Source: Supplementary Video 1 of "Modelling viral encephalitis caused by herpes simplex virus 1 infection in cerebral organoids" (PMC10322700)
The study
The authors grow cerebral organoids from human induced pluripotent stem cells, infect them with herpes simplex virus 1 (HSV-1), and examine the tissue, its gene expression and its neuronal activity, with and without drug treatment.

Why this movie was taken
It is the uninfected reference for the calcium recordings; a companion movie shows an infected organoid. A 60-day-old organoid was plated on a coated glass-bottom dish, where neurons can extend neurites along the glass, and two days later loaded with the calcium dye CalBryte590 AM (brighter when calcium rises). Single panel, spinning disk confocal. Images were background subtracted and show relative change in intensity over time; the colours appear to run from dark red (low) to yellow-white (high), but no colour key is given. Acquired at 5 Hz for 5 min; the file has about 449 distinct frames, so the time per frame in the movie is uncertain. No clock or scale bar is visible in the frames supplied.

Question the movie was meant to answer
What spontaneous calcium activity, if any, occurs in an uninfected organoid, and where and when in the field does it appear?

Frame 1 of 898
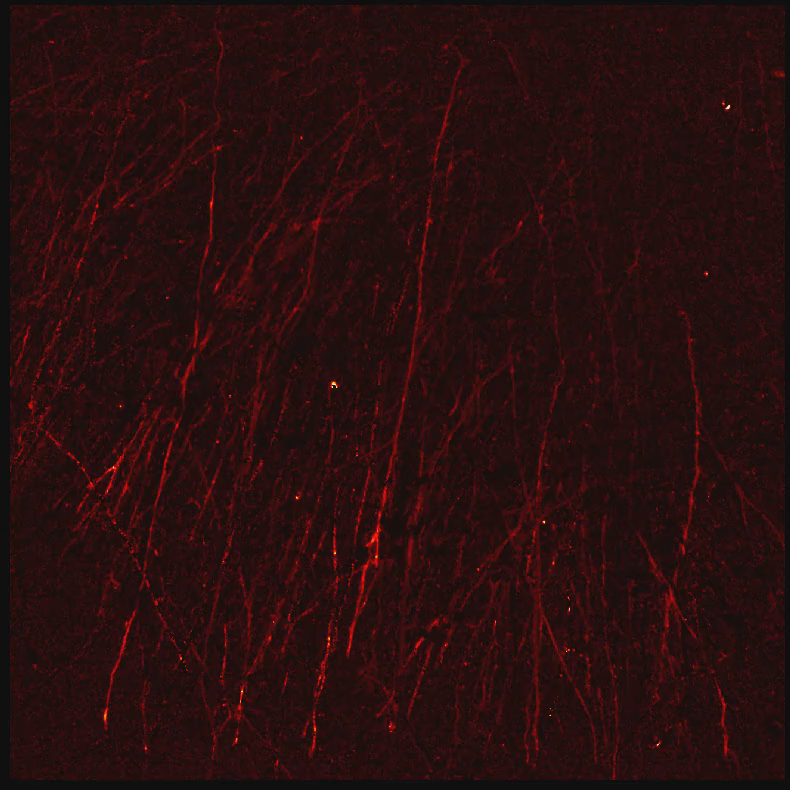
Neurons in this human cerebral organoid have sent long, thin neurites over the coated glass. The processes run roughly parallel, cross in places and gather into loose bundles, which suggests outgrowth from a common source, probably organoid tissue outside the field. I see no clear cell bodies, so the recording mostly reports calcium inside neurites, likely a mix of axons and other processes, possibly with glial processes too.

In neurons generally, an action potential opens voltage-gated calcium channels, calcium rises within milliseconds, and pumps and exchangers clear it over a second or so. CalBryte590 brightens with that rise, so a spike travelling along an axon should light much of its length almost at once at 5 Hz, whereas local channel opening or store release would stay confined. The recording asks whether uninfected neurons do this spontaneously, and whether neurites fire alone or together.

At this moment most neurites are dim, with a few long ones moderately bright along their length and several brighter toward one end, possibly at growth cones. Because the signal is relative to a subtracted background, these may be slightly elevated in calcium, but one frame cannot separate that from residual dye signal. Beaded processes could be varicosities or early degeneration; isolated intense specks are probably debris. No network-wide event is evident.

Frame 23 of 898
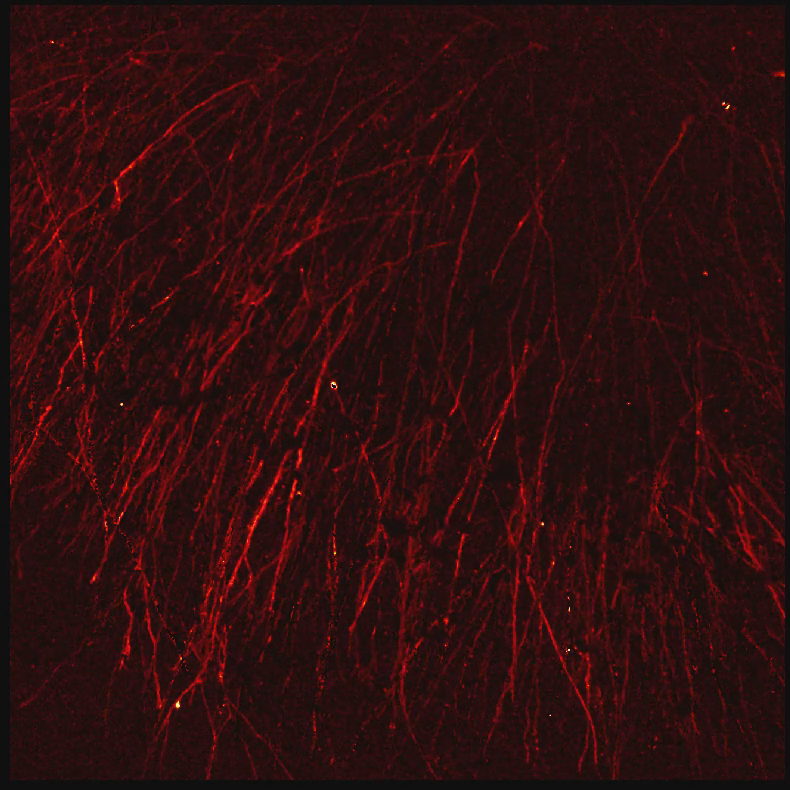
Neurons in the uninfected tissue are spontaneously active, and different neurites take their turn. The long neurite that was bright at the start faded, so its signal was probably a real calcium elevation rather than residual dye. A branched neighbour near the centre peaked by about frame 7. Then one process at upper right went from barely visible to intense along its whole length by frame 9, strongest toward its upper end. It lost about two-thirds of that rise by frame 17.

That fast rise and slower decay fits a spike or short burst opening calcium channels along an axon, followed by pump and exchanger clearance. All parts of the process climb together and peak in the same frame, so a travelling spike is too fast to follow here.

Between frames 9 and 19, many neurites brightened nearly together, most densely on the left, until roughly half of the active field was elevated. The bare glass at lower left did not brighten, so a whole-field shift in brightness or background correction cannot explain it. Their parent neurons were probably recruited by shared synaptic input. Activity is therefore a mix of individual firing and partly coordinated recruitment, not uniform synchrony.

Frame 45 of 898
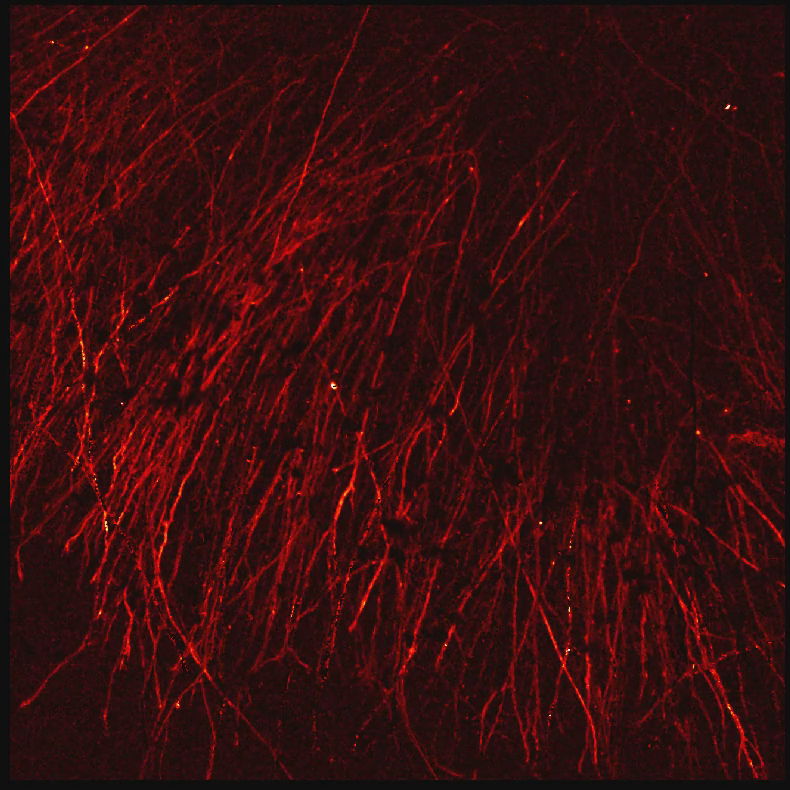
The neurons are moving into a stronger, broader phase of activity, but each neurite still keeps its own timing. The dense bundles on the left hold their signal only until about frame 25, then many parallel processes climb together to a first maximum near frame 35 and stay elevated. Sparse neurites at upper right rise only slightly, and bare glass does not brighten, so a field-wide brightness shift is unlikely. The lone transient seen earlier had largely decayed within ten frames, so an elevation this long probably needs spikes repeating faster than pumps and exchangers can clear calcium, perhaps driven by shared synaptic input; nothing here shows the synapses directly.

Within this rise, a branched process near the centre peaks around frame 37 and has faded by frame 45, while a long straight neurite at the top is still gaining and another at lower right comes up later. The lit segments span long distances without a visible travelling front, fitting propagated spikes.

A fan-like patch also appears at the right edge by frame 38 and persists, possibly fine terminal branches, a growth cone or a glial process.

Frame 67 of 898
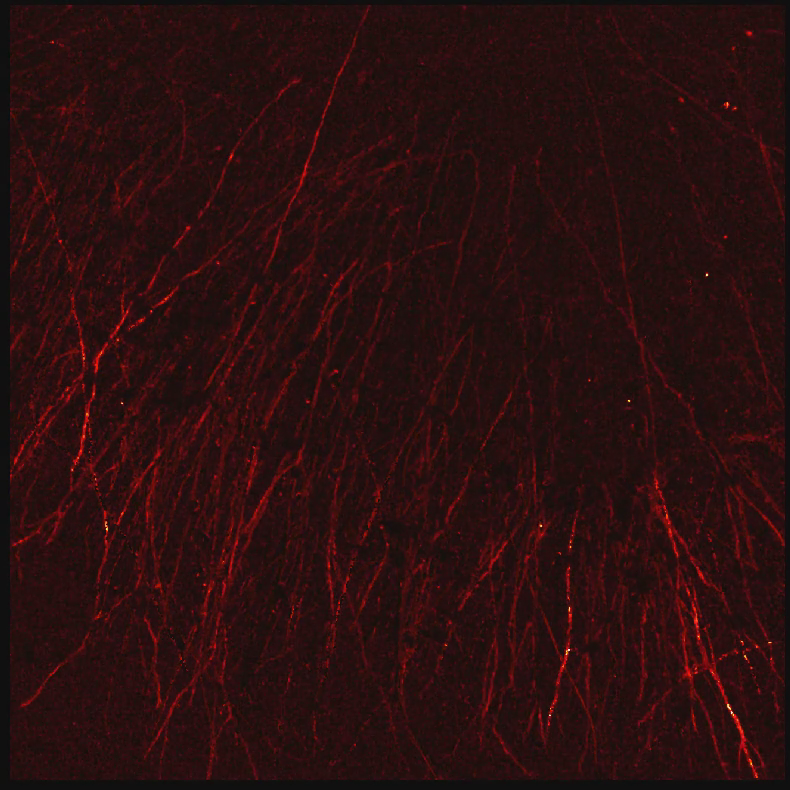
The collective burst is ending: most neurons have probably stopped firing or slowed enough for pumps and exchangers to bring calcium back down. The dense bundles on the left peak around frame 49, then dim progressively to frame 67. This decline is more gradual than the sharp rise of the single process early in the movie. It probably blends slow clearance with neurons dropping out at different times. Spike-activated potassium currents, synaptic depression or inhibition could end such a burst, but the movie cannot distinguish them.

Individual neurons still follow their own schedules. A curved group of processes left of centre brightens around frame 56, and a long, thin neurite at upper right emerges by frame 52, is clearest around frames 60–63, then weakens. The branched neurite on the left and the lower-right process stay bright, which argues against focus loss or bleaching alone. The fan-like patch fades too, so its signal was transient calcium rather than fixed dye.

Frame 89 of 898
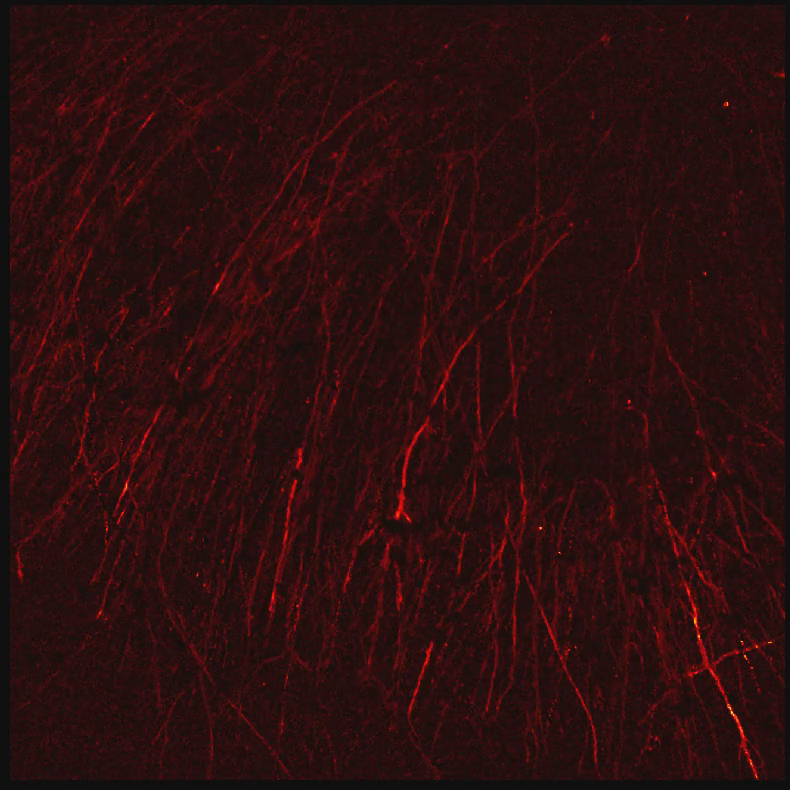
The neurons fall nearly quiet and then start a second, much weaker collective event, carried largely by different neurites. Calcium keeps draining until about frames 79–81, when most bundles are barely visible. One long process near the centre then lights up by frame 83. It looks like two pieces because dark gaps interrupt it, but the pieces rise together, so it is probably a single neurite. More processes join by frame 85, and by frame 89 fainter activity spreads across the field, over roughly half the area lit near frame 49. The slow fall and quick return fit gradual clearance followed by renewed spiking, probably through shared excitatory input. The early neurite may belong to a leading neuron, but firing first does not show that it drove the others.

The long top neurite and branched left neurite, prominent earlier, stay dim, so participation varies between events. The lower-right process remains bright through the lull, suggesting tonic firing or poor calcium clearance.

At frame 89, a bright central process splays beside a dark gap with further processes below. This could be a branch point, or a cell that lies across the neurites and does not change in calcium, so I may have underestimated cell bodies earlier.

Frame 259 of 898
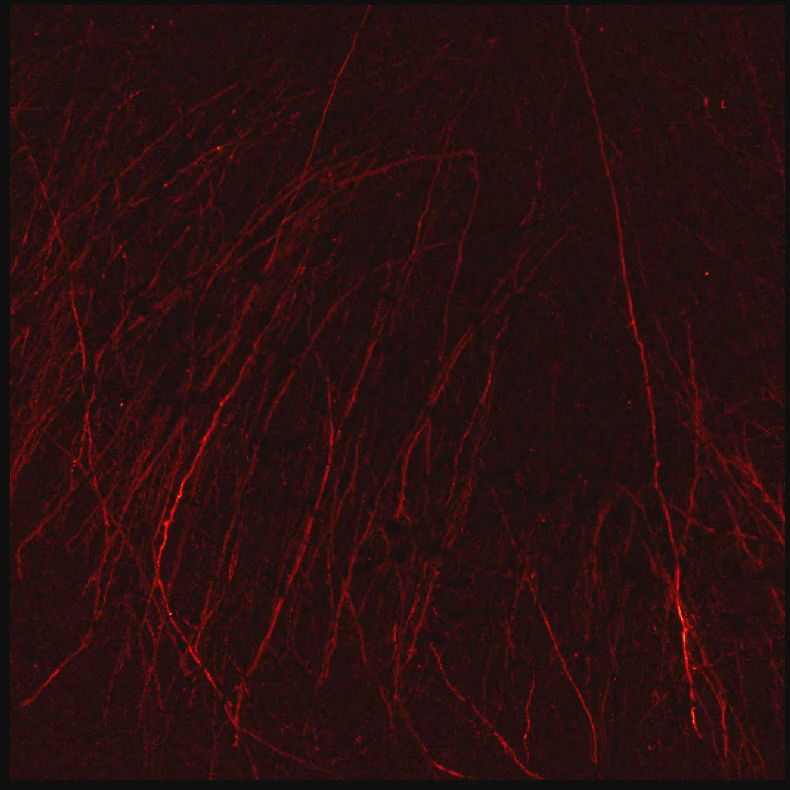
The neurons settle into a cycle of small partial events, full bursts and near-silence, with no sign that activity is running down. The weak event of frame 89 dies away by about frame 105 without growing. A full burst then builds from about frame 125, peaks near frame 155 across about four-fifths of the active field, and falls to a deep trough by frames 193–197. Recovery comes in two steps. Central neurites and the left bundles light together around frame 209, partly lose calcium by frame 219, then brighten into the next burst, which peaks around frames 237–248 and has mostly collapsed by frame 259. Each build-up is slower than the fall. That suggests recurrent excitation recruits neurons progressively, then spike-activated potassium currents, synaptic depression or inhibition stops most of them together.

Participation still varies: a long straight neurite on the right, inconspicuous at frame 237, becomes prominent by 248 and stays bright as others fade. The splayed central process fires in the partial events as well as the bursts, always beside the same fixed gap. The lower-right process bright at frame 89 dims by about frame 120, which weakens my earlier suggestion of tonic firing or poor clearance; intermittent firing fits better.

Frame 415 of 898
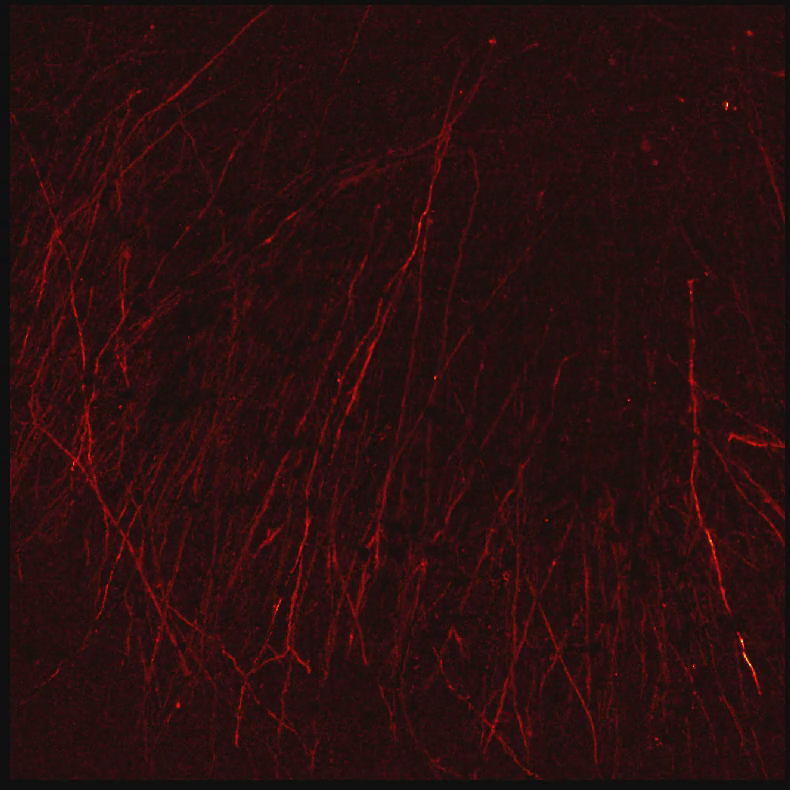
The neurons are still bursting at full strength, and most have gone quiet again by frame 415. After a lull at frame 273, a partial event at frame 285 steps up through frame 301 to a full burst at frame 319, which drains to a trough around frame 349. Calcium then rebuilds from a curved group of neurites left of centre at frame 360. It reaches a second partial event at frame 365, dips until frame 373, then spreads through the left and lower bundles to peak near frame 397 and largely collapses by frame 415. Both build-ups take about twice as long as the falls, which supports stepwise recruitment followed by a shared shutdown.

Network silence does not silence every neuron. In the trough at frame 349, a branched neurite left of centre and several lower-central processes are intensely lit, and some lower-right processes outlast the left bundles. These neurons probably fire on their own or receive different inputs. The branched neurite also flashes within both bursts, so it is not reserved for the lull.

After the second burst a different right-hand process stays bright, while the long straight neurite that persisted at frame 259 is dark, so the late-active neurons also change. The fan-like patch at the right edge is lit in both bursts and dark at the trough, making neuronal terminals somewhat more likely than glia.

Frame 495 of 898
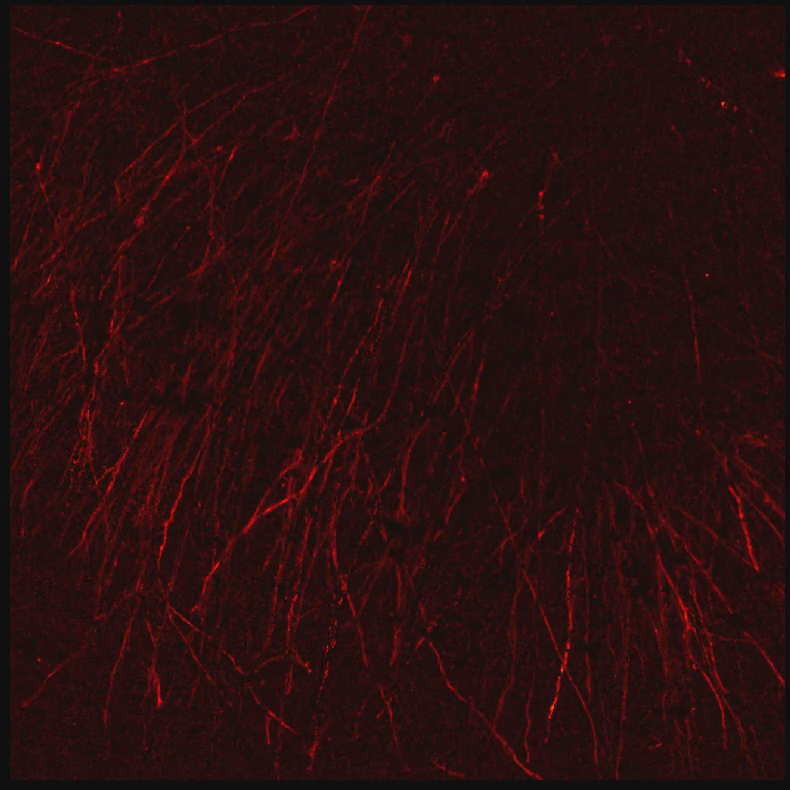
The neurons complete another silence-to-burst cycle, again in two steps. The right-hand process that outlasted the last burst goes dark by frame 428, so its activity also ended. Many neurites then brighten moderately by frame 442, over about half of the active field. The dense bundles partly lose calcium by frame 455, even as one long, curved neurite left of centre becomes intense along most of its length. The left bundles and the parallel processes at lower right then strengthen together to a peak near frame 479. This burst involves about three-quarters of the active field, slightly dimmer overall than the one before, and most of it has collapsed by frame 495.

A first wave thus recruits part of the network, sags, and is followed by a second that recruits most of it, as in the previous cycle. The first wave may prime the second, or both may be driven by input from the organoid outside the field. The shared ending recurs and takes only slightly longer than calcium clearance after a single neurite's transient, so most neurons probably stop spiking within a short window. A branched neurite left of centre and some lower-right processes stay lit afterward, so individual neurons still escape or outlast the shutdown.

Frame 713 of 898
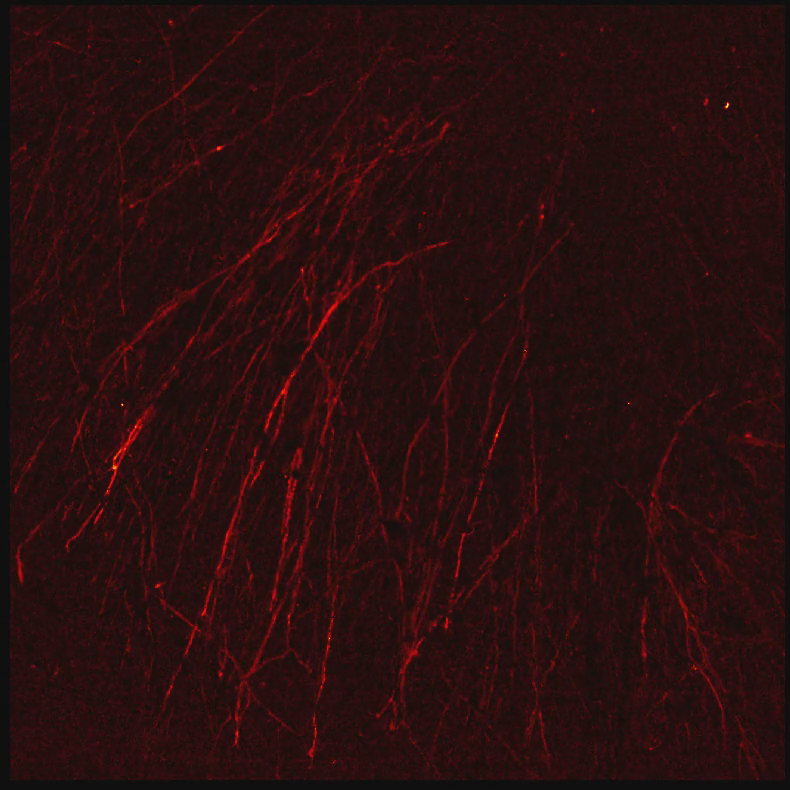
The neurons complete two more full bursts, so neither bleaching nor light damage has noticeably worn the network down. After a lull near frame 509, a partial event around frames 521–531 grows into a burst that peaks near frame 555 across about four-fifths of the active field and drains by frame 587. The next partial event, at frame 599, behaves differently: it fades back to near silence by frame 617 without becoming a burst. A second one at frames 625–631 leads, after a short dip, to widespread activity by frame 647 and a peak near frame 665. Most neurites then collapse by frame 681 and are nearly dark at 691. A partial event therefore does not guarantee a burst; the network may need more time to recover, or a stronger push, after some bursts than others.

Different neurons carry the later burst in turn. One central neurite is intense at frame 625, weaker at 636, intense again at 647–658, then fades as a process at the right edge brightens. Intermittent spiking within a shared excitatory drive would explain this. A long left neurite outlasts the collapse. Another partial event peaks at frame 705, and by frame 713 it is already fading, leaving only selected neurites bright, including a curved one left of centre.

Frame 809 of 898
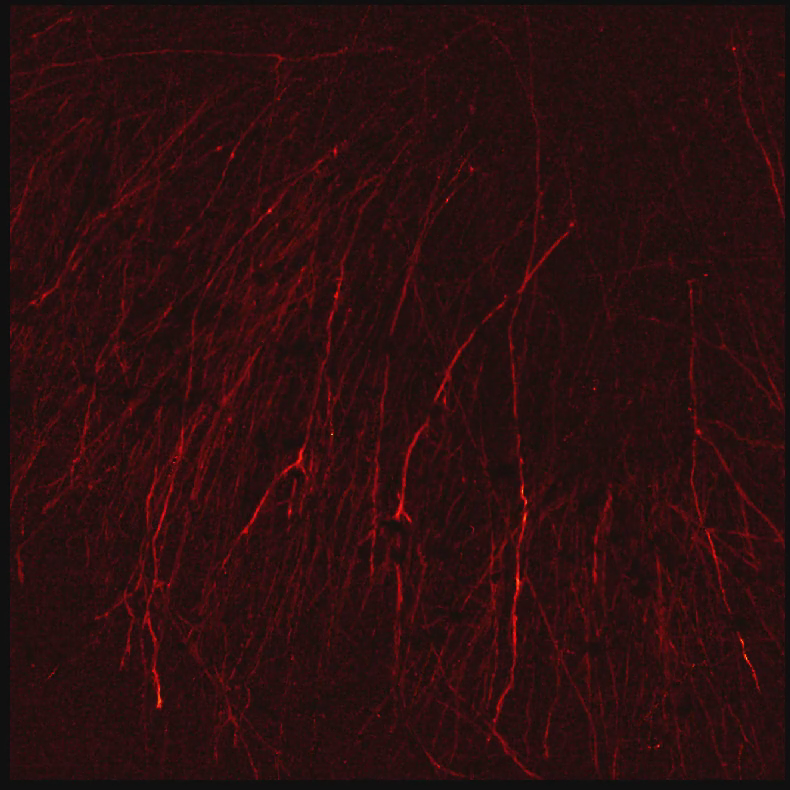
The partial event that was fading at frame 713 dies out by frame 719, and the neurons then go almost directly into a full burst. The left bundles and lower-right processes are widely active by frame 729 and strong from about frame 745, with maxima near frames 749 and 765. They fade through frame 777 to near silence at 793. This fall takes about as long as the previous one, so the shared ending remains a consistent feature even though the build-up varies.

The curved neurite left of centre, bright at frame 713, fires again at about frames 739 and 769, each time brighter than before, and fades between. Crowding makes it less conspicuous during the burst, but it takes part rather than falling silent. A right-hand process comes on late, around frame 775, and outlasts the burst, still lit at frame 793.

By frame 809 the bundles are modestly active again in another partial event, with a few intense neurites. Two of these splay beside fixed dark gaps. The gaps also interrupt other neurites, so they could be cells whose calcium does not change, lying across the processes, or cell bodies of these neurons masked by background subtraction.

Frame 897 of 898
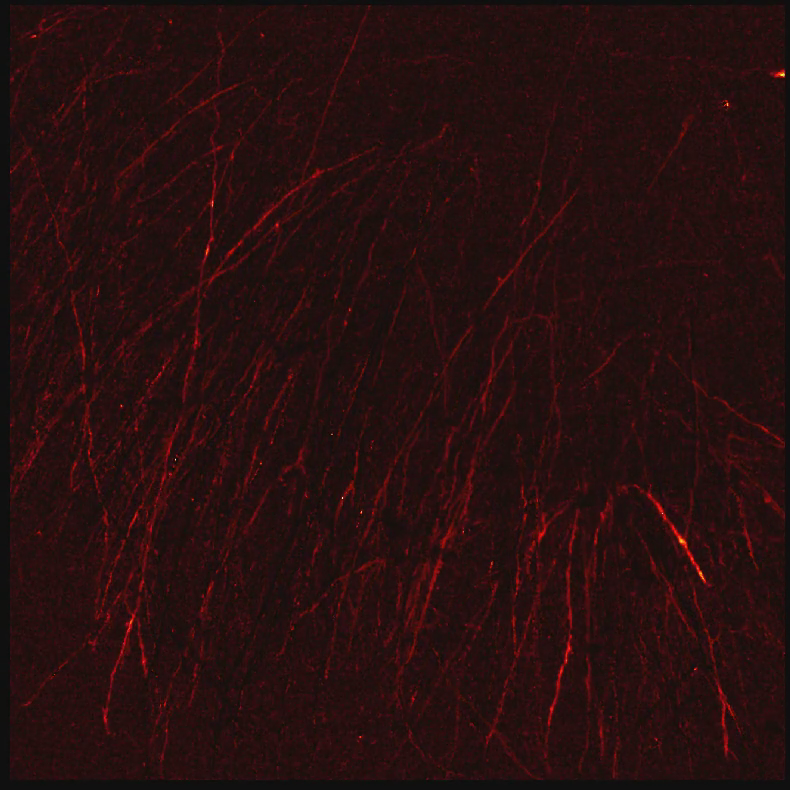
The neurons run through one more full burst, the strongest of the recording, and are falling quiet as it ends, so the network stays excitable throughout. The modest activity at frame 809 was another failed start: most bundles, including both splayed processes, dim by about frame 820. A new partial event at frame 833 dips at 843, then grows until about nine-tenths of the active field is lit near frame 869. A central neurite becomes active during the gap between those partial events and stays lit through the burst. It was not ahead of most earlier bursts, so it is more likely an early responder here than a fixed leader. The upper-right process that fired alone at frame 9 fires strongly for only the second time, at frame 871. Calcium then falls through frame 882 to near silence at 897, probably as spiking stops and pumps and exchangers catch up.

An arched process at lower right becomes the brightest neurite only as the others go dark, so some neurons again fire outside the burst.

Overall, uninfected neurons show ten recurrent bursts, peaking 76–110 frames apart, densest in the left and lower bundles, plus individual firing. Shared synaptic drive remains my inference. In networks grown from dissociated cerebral organoids, blocking non-NMDA glutamate receptors stopped synchronized bursts (PMC6739638), but that was not tested here.

